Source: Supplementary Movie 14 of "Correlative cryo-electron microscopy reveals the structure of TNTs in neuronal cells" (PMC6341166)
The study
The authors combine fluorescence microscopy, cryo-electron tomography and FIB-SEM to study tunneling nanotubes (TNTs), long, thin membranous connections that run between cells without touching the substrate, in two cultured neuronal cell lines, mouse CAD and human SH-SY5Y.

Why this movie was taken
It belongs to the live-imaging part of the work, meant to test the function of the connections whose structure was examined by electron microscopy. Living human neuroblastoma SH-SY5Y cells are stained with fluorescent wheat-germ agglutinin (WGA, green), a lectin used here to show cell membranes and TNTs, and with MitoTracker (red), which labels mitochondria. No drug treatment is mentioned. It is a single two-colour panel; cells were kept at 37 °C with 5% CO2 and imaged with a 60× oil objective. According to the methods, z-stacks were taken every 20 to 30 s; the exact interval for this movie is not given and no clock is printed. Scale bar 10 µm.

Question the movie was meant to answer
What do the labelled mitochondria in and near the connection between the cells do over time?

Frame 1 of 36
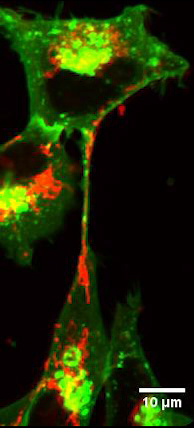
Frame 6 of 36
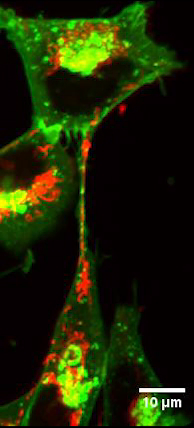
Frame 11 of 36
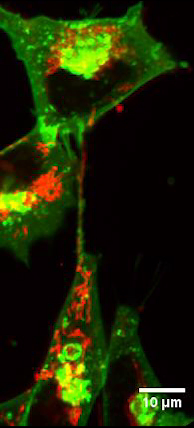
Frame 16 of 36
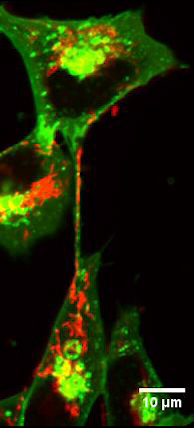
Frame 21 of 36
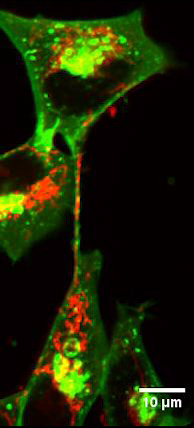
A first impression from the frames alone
Mitochondria at the root may split into a part that stays in the upper cell and a part that travels. Seen: in frame 1 MitoTracker signal runs as a nearly continuous chain from the upper cell's edge into the neck. By frames 3-5 a gap opens at the root, a compact mass sits in the neck below it, and that mass then moves down the shaft in frames 6-10 while the edge mitochondrion stays. Inference: if the chain was one mitochondrion or connected network, fission or rupture at the cell-bridge boundary released the travelling part, and it came from the upper cell. This is the best clue in the movie to the origin of the cargo, which the notes leave open. Two touching mitochondria would look the same at this resolution.

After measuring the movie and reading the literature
Mitochondria at bridge root already apart; no visible split
In the one bridge filmed here, a mitochondrial mass at the top moves down while another stays at the cell edge, but a dark gap of about 1 micrometre already lies between them in the first image, so the movie shows a gap widening and not one mitochondrion being seen to split.

A mitochondrion cannot be said to split unless it is first seen whole. That test came out against the claim; the decisive ones (photoactivation, Drp1, fast sampling, original z-slices) cannot be run on this file. Everything below rests on one bridge root in one movie, with nine independent time points in frames 1-10, since frame 2 copies frame 1.

The movement is real. One short mitochondrion at the upper cell's edge keeps its place within a few pixels and its size (40-51 px) through frames 1-10. Below it a mass about 30 rows long bunches to 14 rows by frames 4-5, then stretches and moves down. Its centroid travels about 4.8 um from frame 3 to frame 9, about 0.04 um/s if the 20 s steps of Supplementary Fig. 5n apply, near the 0.05 um/s given for another bridge.

The continuous chain is not there. In frame 1 the brightest path between the two falls to about a fifth of either side over 1.1 um. The joining level, 66, lies within the red leak of mitochondria-free membrane. Separate pieces from frames 3-5, slid to the frame-1 spacing, join at 42-59. Threads of known brightness added to the gap show what would be caught: a link as bright as a mitochondrion or even the dim shaft, yes; one of about 40 grey levels or less, no. The gap is present at all nine time points and widens to 5.1 um by frame 9.

Against this reading, 66 is a little above the clean controls and above every later frame, and faint red trails the mass in frames 6-9. A very faint link that broke early therefore remains possible, as does a division before recording began.

I conclude that two neighbours already apart moved further apart, one parked and one travelling. Cause and motor are untested. Nor is origin shown: the mass is in the neck from the start, and a projected membrane stain leaves open which cell owns the shaft. Dimming of both colours in frames 11-13 prevents following the mass further.

Movie 13 shows a cluster already within the tube loosening into puncta, not a division at the root. The authors report travel and accumulation; the enlarged figure of this field marks the lower cell, not the root. A review already asserts fission before nanotube entry, and fission governs mitochondrial entry into axons. Even a proven split would be a new case of a known kind. The proposed split is not in the pixels.

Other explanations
1. Fission, or rupture of a faint link, during frames 1-5 (about 13%). For: widening from 1.1 to 2.2 um by f4; f1 joining level slightly high; faint tails later. Against: trough already there in f1; any link must be at or below about 15% of mitochondrial brightness; no breaking or recoil seen.
2. The shaft belongs to the lower cell (a process lying against the upper cell), so the mass was never in the upper cell and the gap is a cell boundary (about 12% as main cause of the gap; the shaft's identity alone is open, perhaps 30-40%, inference). For: in f9-f22 the bright WGA tip of the upper cell lies left of the red streak, and a bright green wedge stands out from the shaft in f28-f36. Against: the authors call it a TNT; membrane stain in projection cannot settle continuity.
3. Codec, projection or focus making the gap (about 3%). Against: kept through f1-f10 with under 0.5 px drift and a bright, constant edge piece. Projection could equally hide a larger separation in z.

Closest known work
Nearest: PMC12607586 (review, passages opened), which states that before entering TNTs mitochondria frequently undergo Drp1-mediated fission; same idea, asserted in general, no root event imaged in the passages read. It leans on PMC8365755 (passages opened), where melatonin favoured fusion proteins, returned DRP1 to control levels and raised TNT transfer, which does not plainly support the claim. PMC6341166 (source, opened): same movie; reports the travel, not the root. PMC6258764 (passages opened): MFF sets size and number of mitochondria entering the axon; similar boundary rule, but within one neuron. PMC10998583 (passages opened): tensile tail-autotomy fission by DRP1/MFF; analogue of a pulled link breaking, inside single cells. PMC4572865 (passages opened): mitochondria transit along microtubule-containing TNTs in PC12 cells. PMC10598779 (keyword search, no match). Left as new: nothing established; a direct view of a division at a bridge root would be new, but this movie does not give one.

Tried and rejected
Kymograph along the bridge: good for travel, not for continuity. Conservation of the mass's summed red: falls 29% from f1 to f5, then rises to f8; saturation and merging with shaft signal make it unusable. Following the mass past f10: rejected because of whole-shaft dimming in f11-f13. A second parting at the root: a streak is at y 144 in f14 right after the dim interval, and a faint spot seems to enter from the root in f24-f27 while the edge mitochondrion stays; neither shows a parent dividing. The edge piece's area varies more after f10 (13-63 px), in part with focus and merging, so its size was used only for f1-f10. Upper-cell origin from WGA: suggestive only. Movie 13 possible spot division, independent frames 30-34: summed signal 626-911, no clear halving. Synthetic pieces from f6-f7 (86-111) contain the faint tail, so they are not a clean separate-object control.

